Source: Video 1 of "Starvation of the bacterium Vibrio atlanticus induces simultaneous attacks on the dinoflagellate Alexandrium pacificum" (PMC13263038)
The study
The authors sample a French Mediterranean lagoon for both organisms, then co-culture them in the laboratory and test whether bacterial culture age and nutrient state, quorum sensing and iron uptake affect how they interact.

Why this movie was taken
It is part of the basic description of the co-culture. V. atlanticus LGP32 (an oyster pathogen) carrying a GFP plasmid, grown beforehand in Zobell medium, is mixed with A. pacificum ACT03, a swimming, flagellated alga isolated from the Thau Lagoon; the algal culture is not free of other bacteria. Single field, epifluorescence, green and red images taken in sequence and merged. Small green cells: GFP bacteria. Large red cells: living algae (chloroplast fluorescence). Large green cells: algae that the caption calls lysed. Scale bar 50 µm. A clock is printed at top left but is too small to read reliably; the frame interval and the age of the bacterial culture are not stated for this movie.

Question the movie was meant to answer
How do the bacteria distribute and behave relative to the algal cells over time, and does this differ between algal cells?

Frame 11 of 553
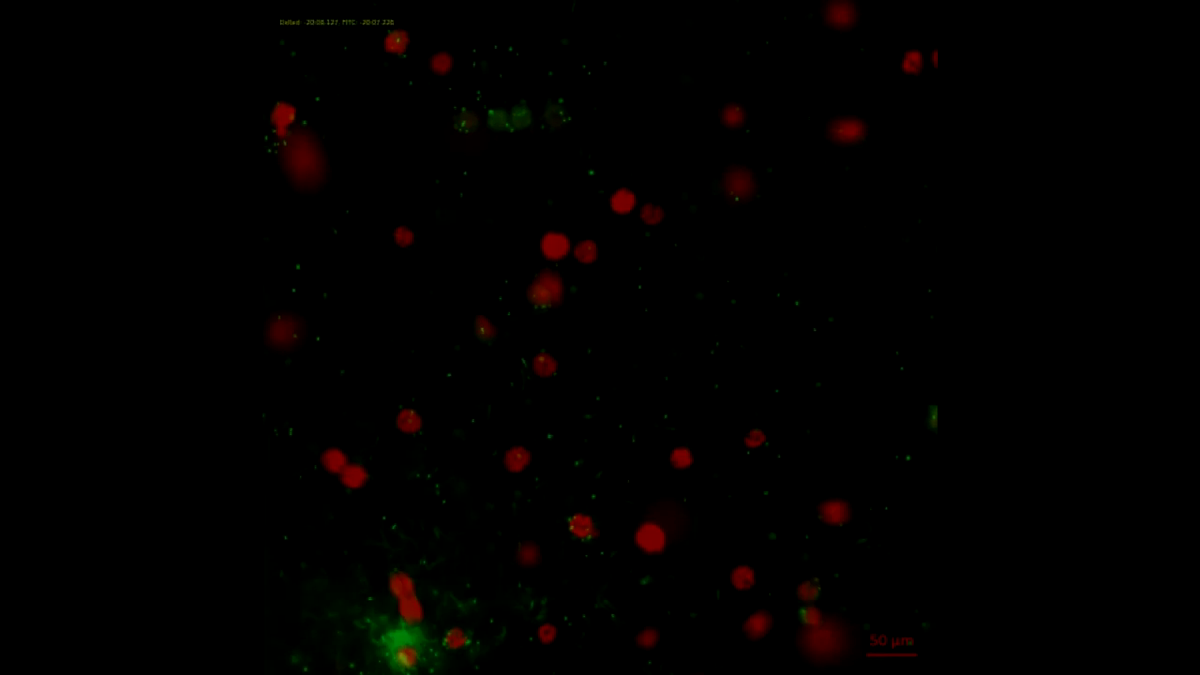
Two swimmers share this drop. Alexandrium pacificum is an armoured, photosynthetic dinoflagellate, typically driven by two flagella, and its chlorophyll autofluorescence marks cells that still hold their chloroplasts. Vibrio atlanticus LGP32, reported by its GFP plasmid, is a far smaller bacterium. Vibrios generally swim with polar flagella and steer up gradients of dissolved nutrients, and a leaking or dying alga is a rich source of these. The experiment asks whether the bacteria treat all algae alike or gather on particular cells, and what happens to those cells.

The interaction is already uneven. Most algae are rounded, about 25 µm across, pigmented, and carry few or no visible vibrios, while many bacteria are dispersed in the water. Around one alga, however, the bacteria form a dense cloud with a looser halo, although that cell still shows some chlorophyll signal. A few others carry small groups at their surface. Four cells in a row have lost most of their chlorophyll signal and glow in the GFP channel, matching the caption's lysed cells; they were probably a chain, which this genus often forms. Their diffuse glow could be algal autofluorescence rather than bacteria inside. One frame cannot show whether clustering precedes damage or follows it, and unlabelled bacteria are also present.

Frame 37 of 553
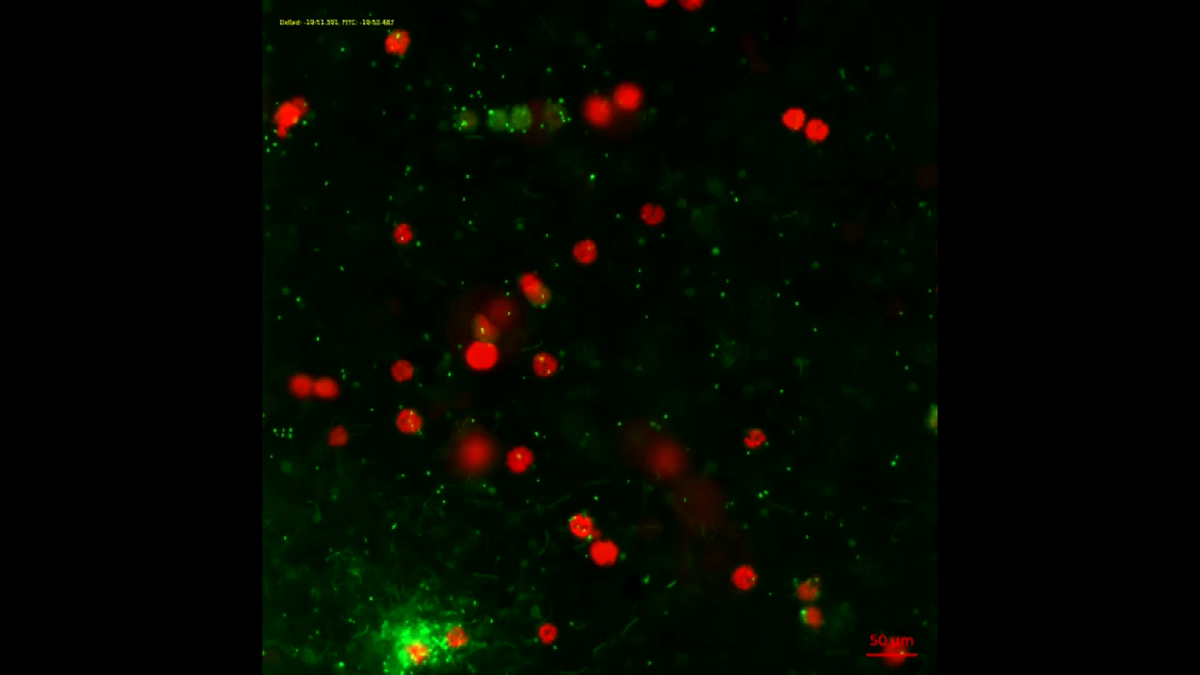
The algae separate into two behavioural groups, and the vibrios favour one of them. Many pigmented cells, including pairs still joined as chains, change places or leave the focal plane between views, so they are swimming; few carry visible bacteria. Other pigmented cells stay put, and several of these hold vibrios at their surface, as do the four pale, immobile cells. The pair beside the dense cloud has swum off, while the cloud stays around its stationary alga and reaches a motionless neighbour.

Short curved streaks around the cloud are probably vibrios swimming during the exposure, so it looks like a dynamic gathering rather than a fixed clump. Chemotaxis toward leaking nutrients could sustain it, while flagellar flow may keep bacteria off healthy swimmers. Whether stopping precedes or follows colonisation remains open. The whole image was dimmer earlier, even its scale bar, so the stronger GFP signal is not bacterial growth, and the first note probably undercounted attached vibrios.

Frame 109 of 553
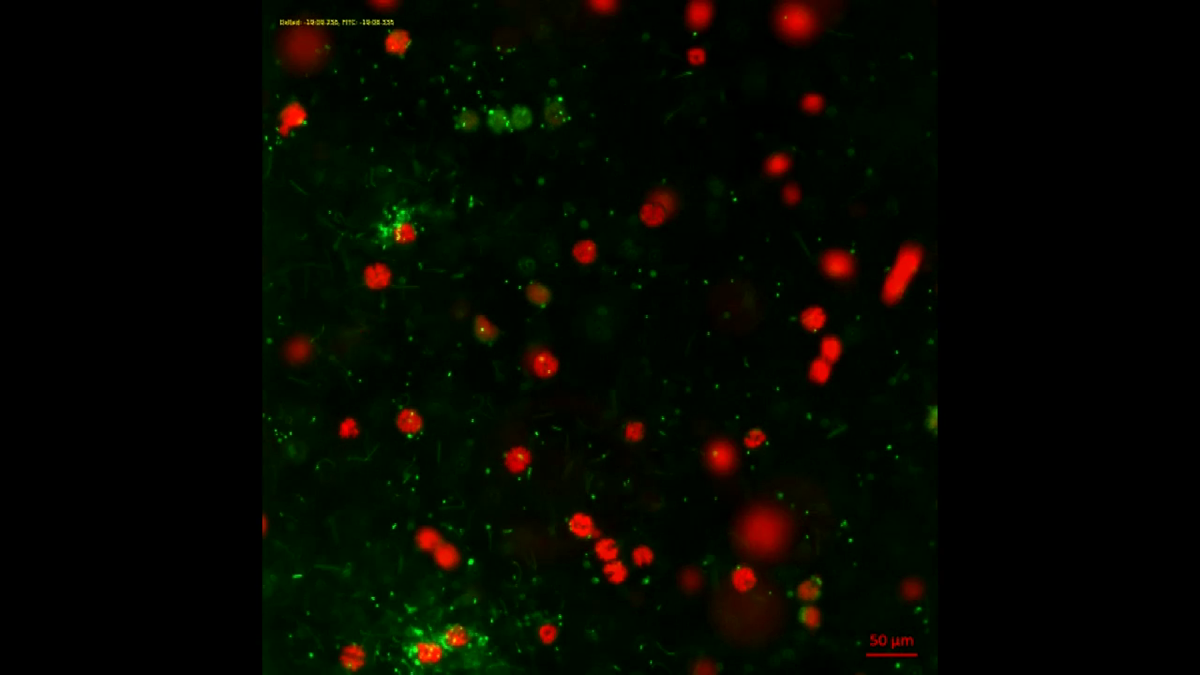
The vibrios build a second gathering while the first one changes hosts and loosens, so these clusters form and disperse. A pigmented alga that was already still, with only a few bacteria nearby, first gains vibrios at its surface and then a dense cloud, with swimming streaks around it. If the barely legible clock gives minutes and seconds, this took under a minute, far too fast for division, so bacteria were recruited from the water. The cloud sits mostly on one side of the alga, which probably marks a local leak followed by chemotaxis.

For this cell, immobility preceded dense clustering, though earlier contacts or unlabelled bacteria could have harmed it. It does not visibly lyse; by the end its chlorophyll signal begins to strengthen and it widens slightly. The older cloud leaves its alga, masses briefly on the far flank of the neighbouring alga, then thins, perhaps as each nutrient pulse fades. The first host has meanwhile widened from about 18 to 22 µm, so a swarmed cell can change without losing its pigment. The four pale cells attract no such cloud, possibly because they are already drained. A mobile alga that passes beside the new cluster leaves without a visible cloud of its own.

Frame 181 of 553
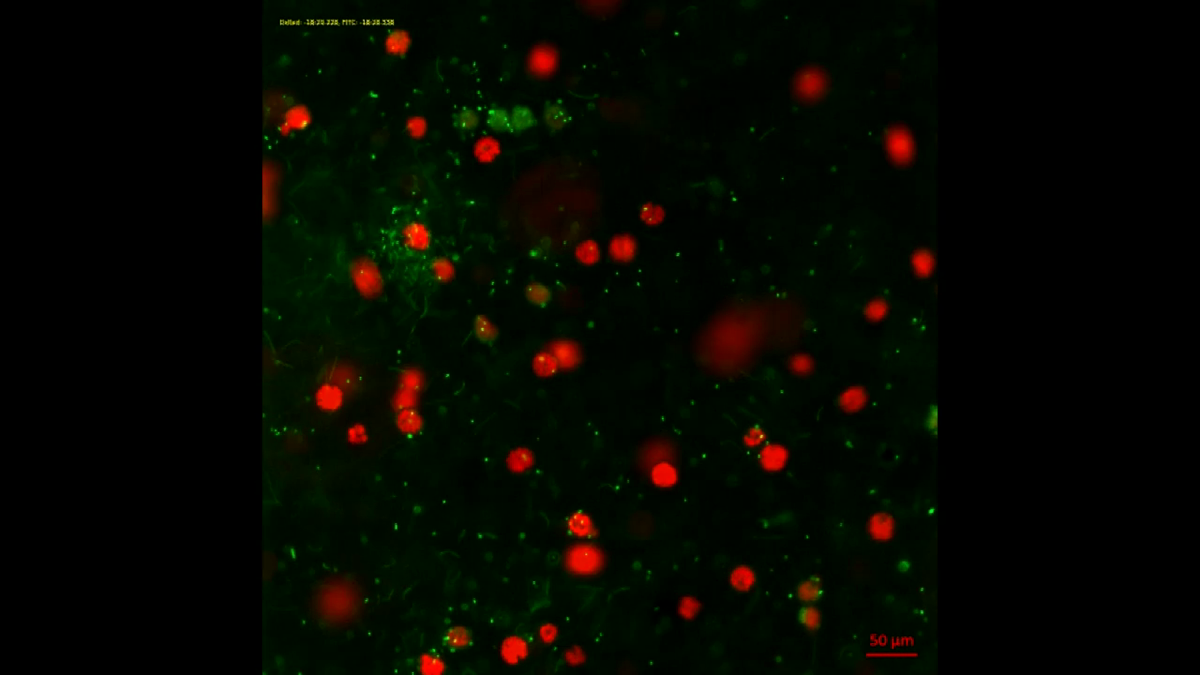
The second gathering completes its cycle: vibrios keep accumulating around the stationary alga, reach a dense peak, then spread into a loose halo. If the clock gives minutes and seconds, the rise and loosening fit within about 40 seconds. Such speed points to swimming in and out rather than growth and death. It fits a leak that weakens: nutrient pulses from lysing algal cells diffuse away rapidly [PMC12423644], and chemotactic bacteria would disperse once the gradient flattens.

The host changes with its swarm. It widens from about 20 to 24 µm and its chlorophyll signal grows much stronger, while unswarmed still algae stay constant. The cell is probably swelling or its chloroplasts are losing normal energy use, both early signs of damage, though no lysis is visible. Another alga enters the cloud near its peak, and the host is later slightly displaced, so stirring may have helped loosen the swarm.

The first gathering has almost vanished. The neighbouring alga on which it last massed keeps its surface vibrios but now loses about a quarter of its chlorophyll signal without moving. Other still algae retain small surface groups without drawing clouds, so lasting attachment and mass recruitment look like separate behaviours.

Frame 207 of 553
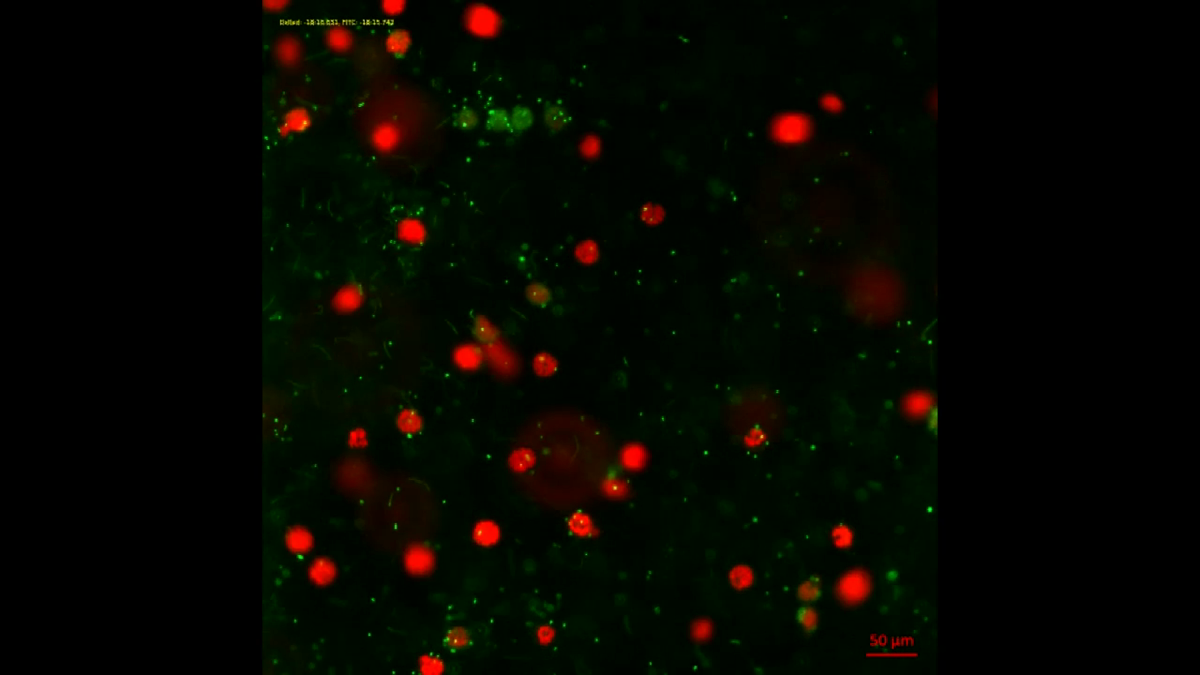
The second swarm keeps dissolving, and no other replaces it. Around its stationary alga the vibrios thin from a broad halo with many swimming streaks to a small remnant beside the cell, within about 13 seconds if the clock is read correctly. Much of the thinning is already visible before several swimming algae crowd in, so stirring is not required, though it may hasten the end; a fading leak remains the likelier cause. The host stays wide and strongly fluorescent as the vibrios leave, so its stronger chlorophyll signal is a change in the alga and not light from the bacteria. It shifts slightly, probably because swimmers jostle it.

Attachment behaves differently. Many still algae keep their vibrios in nearly the same surface positions while the swimmers rearrange completely, which suggests adhesion rather than continual chemotactic renewal. Two of the pale cells briefly seem pigmented, because a swimming pair crosses over them. One newly arrived pigmented alga has GFP signal beside it, although chance overlap could explain this. The still alga beside the first host goes on losing chlorophyll signal, by roughly a tenth here, with vibrios still on its surface; degradation is likely, since several other still algae do not fade.

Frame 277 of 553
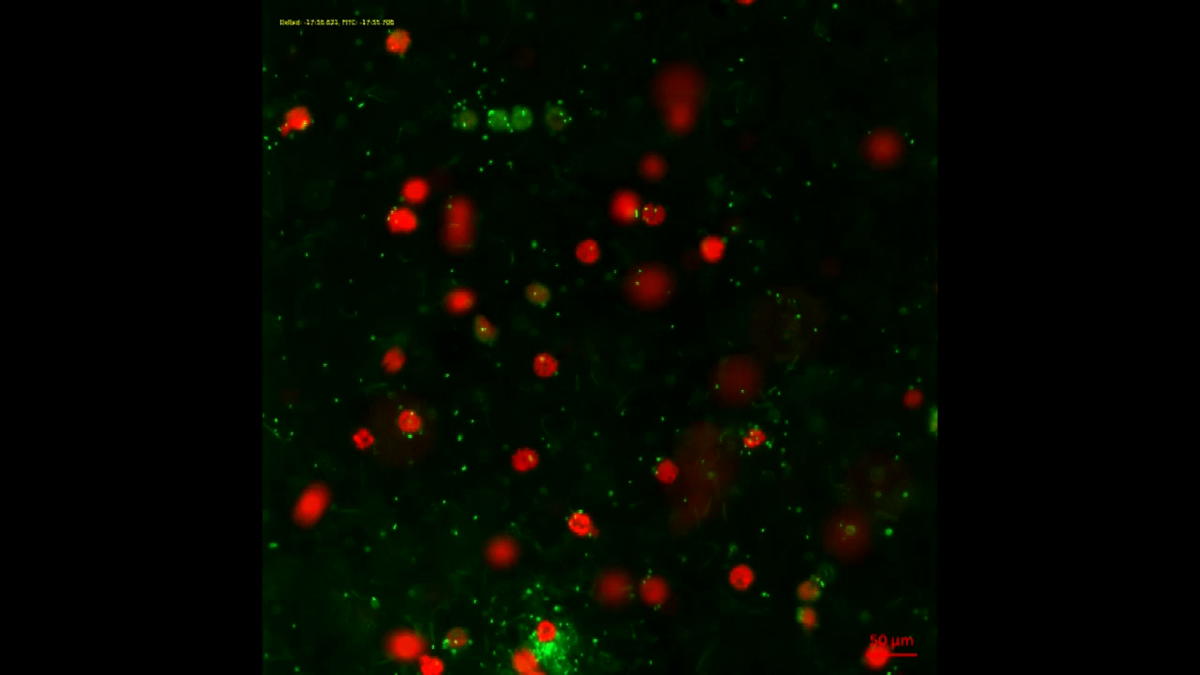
The vibrios build a third swarm, again around a pigmented alga that had long been still. A few loose bacteria lie near it at first. They thicken into a halo about halfway through the interval, then into a dense mass against one flank within about 15 seconds by the clock, so recruitment again explains the rise better than division. By the end the mass still holds while loose vibrios spread widely around it. The off-centre peak again suggests a local leak, and the repetition suggests that algae release attractants at separate moments. Swimming algae pass close by as the swarm starts, so a collision might have provoked the leak, but that is a guess.

The new host responds in step: its chlorophyll signal strengthens and it widens from about 17 to 19 µm as the halo thickens. The movie does not separate whether the change in the alga releases the attractant or the arriving bacteria cause it.

The second swarm's alga remains wide, pigmented and nearly in place, with a few vibrios left along one edge, so most recruits left and a few probably adhered. The alga beside the first host keeps fading. The four pale cells still draw no swarm.

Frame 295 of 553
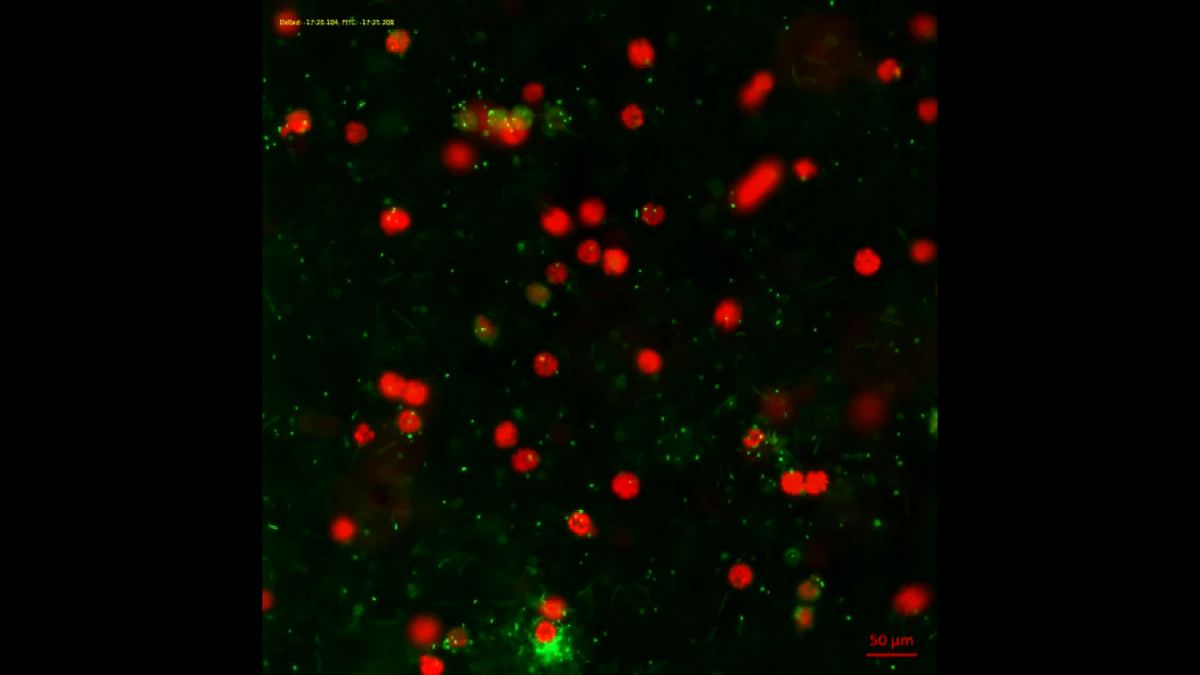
The third swarm holds and tightens instead of dissolving. Over about 11 seconds, if the clock is read correctly, the vibrios pack into a brighter, more compact mass on the same flank of the still alga, while some of the loose halo thins. Small molecules diffuse across a cell's width in roughly a second, so a single brief pulse would hardly keep the bacteria there. The alga probably leaks continuously from one site, although vibrios sticking to exuded mucus could look the same. Its chlorophyll signal persists, so there is still no visible lysis.

One alga leaves the swarm's edge and another arrives beside the clustered cell, yet the mass stays. This weakens the earlier idea that crowding swimmers disperse a swarm.

Elsewhere, swimmers overlap another still alga and move off, and it keeps its place and its surface vibrios. A loose group of bacteria then lies beside it, too sparse to call a new swarm.

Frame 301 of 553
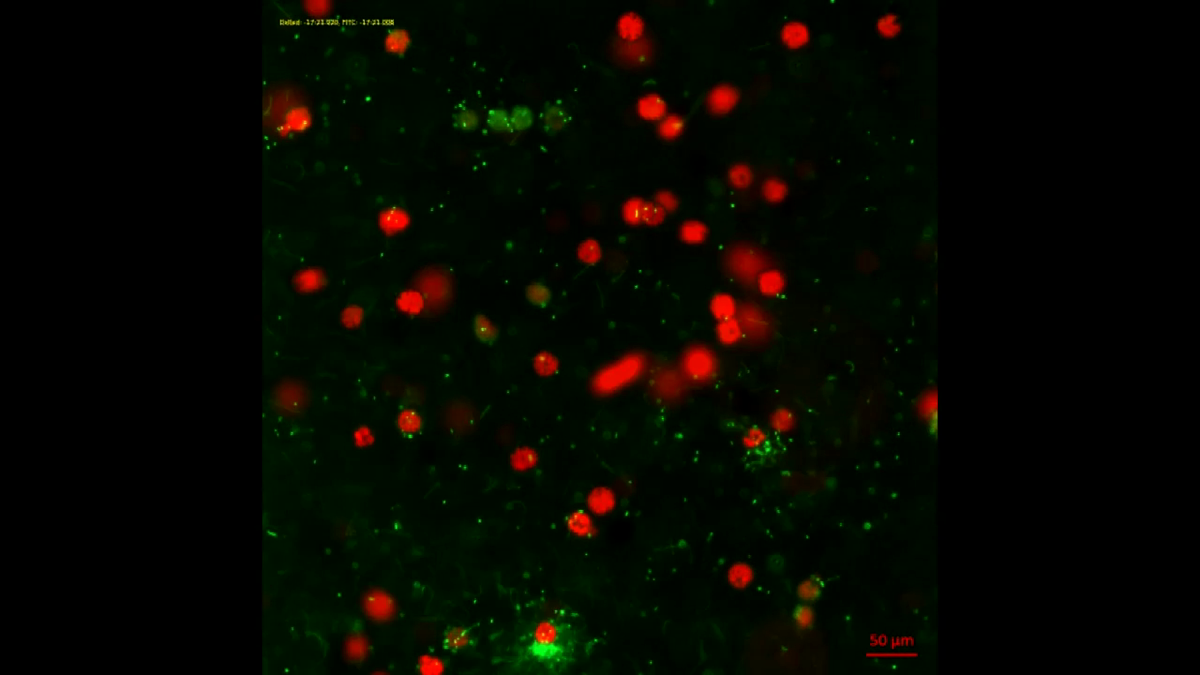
The vibrios begin a fourth, smaller gathering while the third holds. The loose bacteria beside the still, pigmented alga, last noted as too sparse for a swarm, had been strung out from its flank toward a neighbouring pair. About four seconds later, if the clock is read correctly, they form a compact group roughly 40 µm across against that flank. Vibrios elsewhere swim tens of micrometres per second, so inward swimming is enough to explain this; a weak new leak followed by chemotaxis is the likely cause. The joined pair has left and another alga now sits beside the cell, so flow from passing swimmers may also have moved the bacteria.

The third swarm keeps its dense one-sided mass with a broad halo, which supports a continuing source. A swimmer has moved off the four pale cells, which are still without visible chlorophyll signal and without a swarm; the pigment seen there was overlap.

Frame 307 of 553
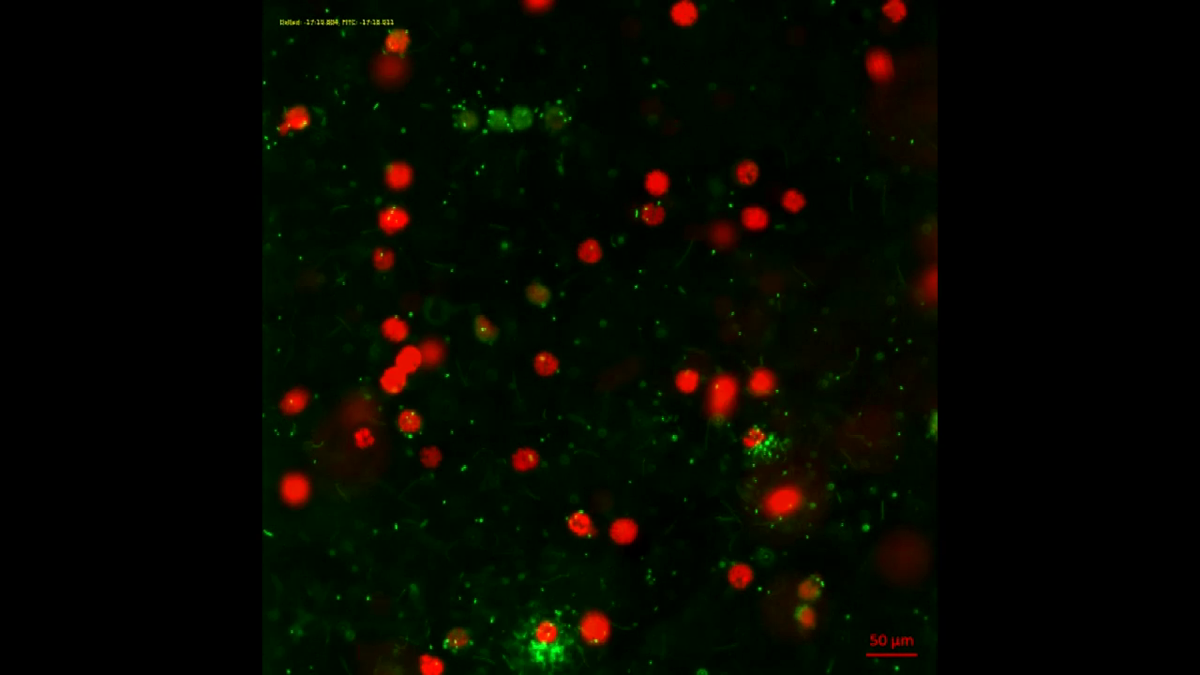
The vibrios tighten the fourth gathering while the third breaks into patches without yet shrinking, so the two swarms keep separate timing in the same water. In about three seconds by the clock, scattered bacteria beside the still, pigmented alga pack into a brighter patch against its flank. The alga beside it has left, yet the patch persists, so a local leak now looks likelier than that neighbour's flow.

Around the third alga, the dense mass splits into a few clumps on the same flank, but its total GFP signal near the host hardly changes. The vibrios have therefore rearranged rather than left. Its source may be starting to weaken, though a swimmer newly beside it may simply have stirred the bacteria. Both host algae keep their chlorophyll signal, and that of the third is now clearly stronger than before its swarm.

Elsewhere, swimmers leave a still alga but the vibrios seen over them stay at or beside it, which supports attachment to still cells.

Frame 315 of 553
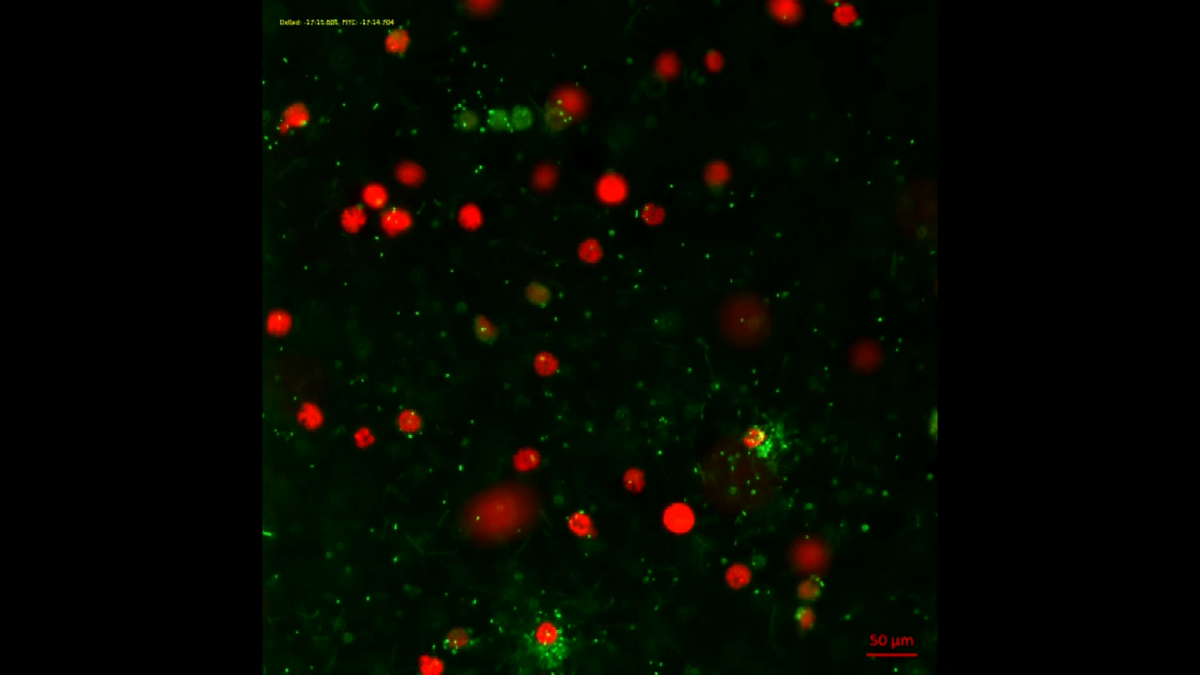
The vibrios trade places between hosts: the fourth gathering draws level with the third, which now dissolves. In roughly four seconds, if the clock is read correctly, the bacteria beside the fourth still alga thicken into a bright mass against its flank, with GFP signal now overlapping the cell's edge. Loose vibrios and short swimming streaks surround it, as expected if recruits are still arriving. Several swimmers nearby have left, so the growth does not depend on their flow, and a local leak with chemotaxis remains the best explanation. The fourth host's chlorophyll signal begins to strengthen at the same time, as in earlier hosts.

Around the third alga, the bright mass breaks into a dimmer, more even scatter and loses about a third of its GFP signal. The swimmer beside it has gone, yet loosening continues, so a weakening source now looks likelier than stirring, although an after-effect of its passage is possible. The two swarms are over 200 µm apart, so each probably follows its own alga's leak rather than exchanging bacteria. The third host stays bright while its vibrios leave, and the pale cells still draw no swarm.

